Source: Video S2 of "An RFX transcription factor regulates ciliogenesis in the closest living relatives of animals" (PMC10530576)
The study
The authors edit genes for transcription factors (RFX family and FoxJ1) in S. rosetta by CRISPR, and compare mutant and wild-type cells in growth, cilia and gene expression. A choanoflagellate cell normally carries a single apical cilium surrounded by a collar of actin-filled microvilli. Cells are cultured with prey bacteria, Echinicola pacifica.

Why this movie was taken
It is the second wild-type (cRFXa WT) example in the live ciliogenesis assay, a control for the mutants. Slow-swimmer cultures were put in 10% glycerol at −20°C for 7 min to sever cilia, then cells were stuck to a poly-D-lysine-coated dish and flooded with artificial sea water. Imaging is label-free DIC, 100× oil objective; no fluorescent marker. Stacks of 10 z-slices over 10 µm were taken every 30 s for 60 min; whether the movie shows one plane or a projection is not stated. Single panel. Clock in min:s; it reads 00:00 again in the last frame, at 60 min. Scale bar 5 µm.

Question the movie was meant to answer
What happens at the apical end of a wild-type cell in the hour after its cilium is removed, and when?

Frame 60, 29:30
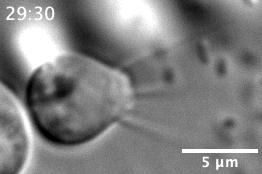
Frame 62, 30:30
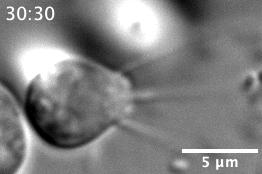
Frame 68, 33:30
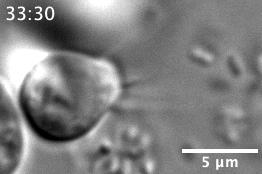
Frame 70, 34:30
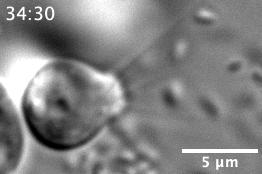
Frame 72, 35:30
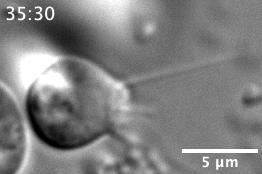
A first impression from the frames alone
Wild-type cell loses a collar-length regrown cilium and builds another from the same site. Seen: the shaft is about 7.5-8 µm at 27:30-31:30, its base thickens from 30:30, it is sharply kinked at 32:30-33:00, and the apex looks bare at 34:30 although the apical outline and upper microvillus are in focus. A short central shaft then lengthens to about 8 µm by 45:30. Inference: the cell ran two ciliogenesis rounds in one hour, so loss after regrowth is not specific to mutants and 'time to a full cilium' is ambiguous in this assay. Whether the first shaft was resorbed, shed or hidden is not resolved. Possible triggers include light dose, cell rolling, neighbour contact, bacteria or an unstable first axoneme.

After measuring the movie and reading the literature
Normal cell drops its new cilium, regrows it
In one film, a normal choanoflagellate cell that had regrown much of its severed cilium appears to lose it at about 33 minutes and grow another from the same place, an ordinary event that the paper itself counts at about one per normal cell per hour.

The test that would settle this, the z-stack at 33:30-35:00, is not available. What follows rests on one event in one wild-type cell.

A choanoflagellate whose cilium has been cut off grows a new one from its apex. In this cell the new shaft reaches about 7.5-8.4 µm in projection by 27:00-31:30. Its base thickens from 30:30, then swells and kinks at 32:30-33:00. At 33:30-34:30 the cell tilts, focus changes and two faint lines run out from the apex at frame 69, so those frames cannot prove loss. From 35:00 a stub of about 1.3 µm is visible, and it lengthens to 4.6 µm at 39:30 and 6.9 µm at 43:30. Contrast of a long shaft falls from 14-17 to 2-5 across the gap and is back at 13 by frame 88. A kymograph without hand-set tips shows two ramps. The blunt, in-focus tips moving outward in order are the best evidence against a long cilium that was only tilted out of view.

The mutant movie S3 is a clear positive case: a straight shaft thickens and kinks at its base, is gone within about three minutes, and regrows from the same place. S4 shows a similar loss. The other wild-type movie, S1, shows steady growth without collapse until beating and bacteria hide the shaft. The likeness to S3 favours resorption over shedding, but the fate of the material is inferred and the trigger is untested.

The paper already reports the phenomenon. It states that nascent cilia sometimes collapse and resorb before a new round, and counts 1.00 collapse per cell per hour in wild type against 6.24 in the mutant. The inference that loss is not specific to mutants is therefore right, and published; one collapse is the wild-type average. The inference about timing is only partly right: completion is scored when the tip crosses the collar edge, and the completion curves do not show any later loss. Whether this shaft had crossed the edge cannot be told.

A faster second round (0.63 against 0.29 µm/min by hand) does not hold up: automated intervals overlap, S1's first round is 0.51, and S3 shows a slight slowing, 0.47 to 0.40. Flagellar retraction and regrowth under confinement is known in the same species (PMC7895527). I score this low: probably real, ordinary and already in the source paper.

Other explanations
One continuous cilium hidden by tilt or focus: about 10%. For: outline change, and the faint lines of frame 69. Against: blunt in-focus tips at 2.5-4.6 µm with the upper microvillus visible to several µm in the same frames, and ordered lengthening. Shed whole or broken off: about 10%. For: sudden loss, and whole-cilium shedding is known in mammalian cells (PMC6699714). Against: no free shaft seen in frames 67-76, though one could drift away between 30 s frames; a long rod at frame 77 may be a bacterium; the thick, kinked base matches S3. Trigger (light, neighbour contact, bacteria, unstable axoneme): not testable; collapse also occurs in S3, which has few bacteria.

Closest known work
Nearest: PMC10530576 (source paper, opened). Same: collapse, resorption and a new round of growth, same assay, counted in wild type. Left over: only that this cell's cilium was unusually long in projection when lost. PMC7895527 (opened, passages on retraction): S. rosetta retracts its flagellum, mostly within 500 s of 2 µm confinement, and regrows it at about the same position after release; here there is no imposed confinement and the cilium is nascent. PMC6699714 (opened, passages on loss modes): mammalian primary cilia are lost instantly by shedding, gradually, or by both (32, 11 and 26 of 69 events); different cilium and cell.

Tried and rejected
Faster second round: rejected as above; the first round in S2 may simply be slow. Automated length by curve fitting: null too high, support only. Contrast at single distances in frames 69-88: inflated by bacteria, so only the joint minimum is used; even that is only 8.9 at frame 84, where the shaft is about 5.6 µm. Collar-edge crossing: not resolved. Spliced or repeated frames: none duplicated. Free shed shaft: none seen in frames 67-76. A second cilium beside the first at 30:30-31:30: the thick base allows it, but a stuck bacterium or the start of collapse fits as well.

